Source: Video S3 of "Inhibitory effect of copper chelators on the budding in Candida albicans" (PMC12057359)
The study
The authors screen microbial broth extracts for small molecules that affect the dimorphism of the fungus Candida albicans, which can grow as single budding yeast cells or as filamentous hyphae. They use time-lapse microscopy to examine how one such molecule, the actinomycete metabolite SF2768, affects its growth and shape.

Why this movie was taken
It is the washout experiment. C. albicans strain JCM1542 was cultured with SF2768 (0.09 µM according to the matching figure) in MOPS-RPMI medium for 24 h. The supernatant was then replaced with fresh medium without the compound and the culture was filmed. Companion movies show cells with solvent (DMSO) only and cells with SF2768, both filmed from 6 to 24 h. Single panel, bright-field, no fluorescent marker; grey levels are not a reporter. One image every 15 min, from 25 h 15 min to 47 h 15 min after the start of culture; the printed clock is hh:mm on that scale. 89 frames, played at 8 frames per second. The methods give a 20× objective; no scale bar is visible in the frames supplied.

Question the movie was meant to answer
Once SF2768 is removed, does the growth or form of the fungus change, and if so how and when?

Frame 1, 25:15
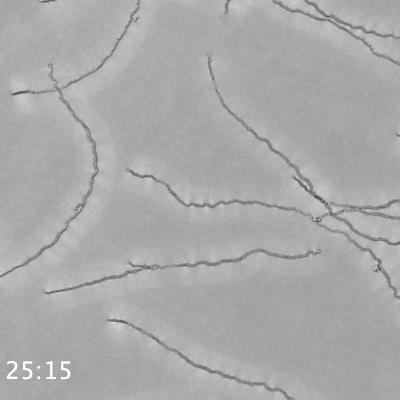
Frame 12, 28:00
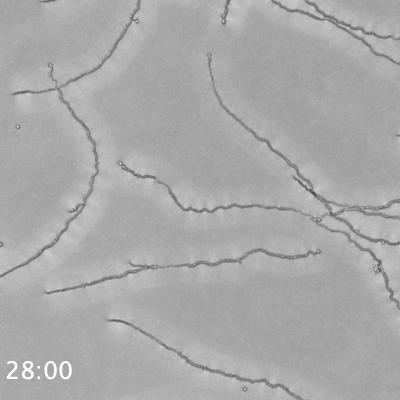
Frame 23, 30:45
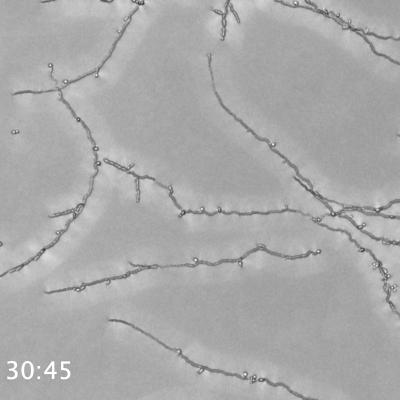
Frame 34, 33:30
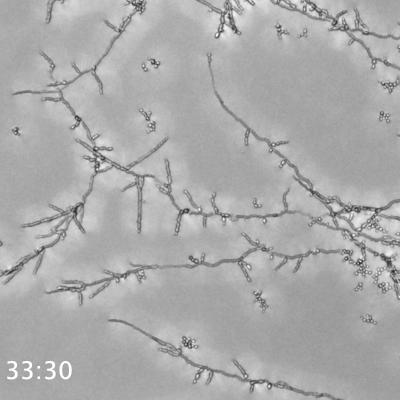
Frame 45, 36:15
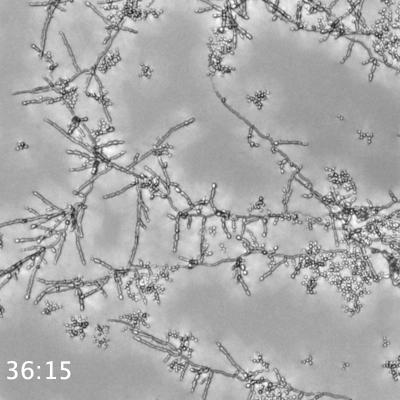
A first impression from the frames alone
A whole filament bows, then swings abruptly as yeast accumulate on it. Seen: the lower part of this filament bows slowly into the open medium from about 27:45 to 32:00. Between 32:00 and 32:45 its course changes sharply: it ends in a dark, thick bundle inside the field where it had run on out of view. By 33:15-34:00 the dark part lies back toward the crowded side. The notes do not describe this. Inference: growth of an out-of-view part against a fixed end could buckle the filament, or buds could loosen its adhesion so that it folds or breaks. Shear from the swing could release the yeast cluster that Note 3 reports at 32:15, linking mechanics to dispersal.

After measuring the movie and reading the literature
A fungal filament swings on a hinge
After an antifungal compound was washed away, one Candida filament turned slowly about a fixed point and then swung and crumpled within about an hour; two other filaments in the movie also slid sideways, so this looks like slipping of poorly anchored filaments, and no link to yeast release was shown.

What could not be tested comes first. Adhesion, force and depth were not measured, and at 15 min intervals the order of swing and yeast release is unknown. What follows describes one filament in one movie; its cause is inferred.

The filament does move. Stage drift is at most about 0.6 px to frame 43, and four of seven reference positions vary by 1 px or less. For over six hours a point by the early yeast cluster acts as a hinge. Below it, a kink moves left in two episodes, around frames 9-13 and 21-28. The hinge-to-kink direction turns by about 16° while the chord rises only 6%. This is mainly turning.

Between 32:00 and 32:15 the lower part jumps and a thin curled free end comes into view. That end already touched the image edge in the previous frame, so nothing need have snapped. Over the next hour the visible span shortens from about 108 to 69 µm, by hand-read points. The swing reverses after frame 30, and by 33:15 the piece lies back toward the crowded side. It flips again at frames 37 and 43.

Three of five cleanly tracked filaments slide by 5 px or more; two stay still. The middle filament bows about 5 px in frames 1-7 with no buds visible on it, and the bottom filament bows about 10 px and partly returns. In Video S2, with the compound present and few yeast, five of seven tracked positions shift by 3-6 px. In Video S6 shifts are seen by eye. Slow sliding therefore does not need a yeast load. No second crumpling filament was found, but the automatic search was unreliable. Timing shared between two filaments is weak (r about 0.3) and absent with the third.

The link to dispersal is not supported. One group of about five cells appears beside the filament in the interval of the jump. A loose pair was there by 28:30, and a free cluster elsewhere was present at 32:00. Swinging is not required for release.

The paper describes resumed branching and lateral budding, with no filament mechanics in what I read. Fig 2B, at 26, 34 and 42 h, misses the swing. The nearest opened work, PMC2847914, covers lateral-yeast dispersal with possible shear erosion. What is left as new is a description of one filament at the image edge.

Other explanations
1. Buckling by growth against a fixed end (about 15% for the focal filament). For: the middle and bottom filaments bow between points that look held, and the focal chord rises 6%. Against: the focal end seen from frame 29 is free. Untested: what held or pushed it out of view before frame 28.

2. Shared medium movement or a disturbance between frames (about 15%, may contribute). For: the focal and bottom filaments both move near frames 9-12 and 21-24, and loose clusters also move. Against: bowing directions differ, and step correlations are weak: r=0.28 and 0.31 with the bottom filament (2 and 1 of 25 circular shifts as large), 0.11 with the middle filament (16 of 25), -0.21 between middle and bottom (11 of 25).

3. Breakage at the image edge (about 5%). The end in frame 29 resembles the one at the edge in frame 28.

4. Focus change, drift or a second filament (under 3%). Against: drift and the four steady references, and kink tracking in both directions.

5. The swing causes yeast release (about 8% as a contributor at frame 29). For: 1 new group of about five cells appears beside the filament in the interval 28-29. Against: a loose pair is beside this filament by frame 14 and a free cluster is at (304,48) in frame 28, both before the swing.

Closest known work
Nearest: PMC2847914 (opened). C. albicans biofilm dispersal; lateral yeast leave hyphal layers continuously, with shear erosion named as a possible passive route. Same: lateral yeast release. Differs: flow biofilm, and no swing of single filaments in the passages read. What is left as new is only the description of one filament turning on a hinge and crumpling in still culture.

PMC12057359 (opened; source): same movie, budding and branching only.

PMC6707306 (opened): attachment and detachment under flow; hyphae help maintain adhesion. No filament kinematics in the passages read.

PMC8053999 (opened): macrophages bend and fold C. albicans hyphae. Same: whole hyphae bend. Differs: immune cells supply the force.

PMC10866020 (opened): mixed-biofilm mesoscopy; no filament swing in the passages read.

PMC11178357 (abstract only, not opened): self-buckling of gliding cyanobacteria; active motility, unlike here.

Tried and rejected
The automatic block-matching scan was not specific: it counted elongating tips and crowded yeast (mean 7.8% in both DMSO and S6, 0.9% in the main movie, 0.8% in S2) and largely missed the known swing between frames 28 and 29, so its negatives are not used. A point tracker on a filament meant as a stable control wandered along it by up to about 9 px with match scores down to 0.62, so it was not used as a control. The free-cluster count merged clusters with filaments and is used only for clusters visible by eye. Ridge followers that lost the line or may have jumped to neighbours were dropped: mid x=180, arc row 150, long row 130, low x=200 and topR x=330 in a check. Three of seven references in a check exceed 1 px and are reported above. Synchrony is only suggestive.

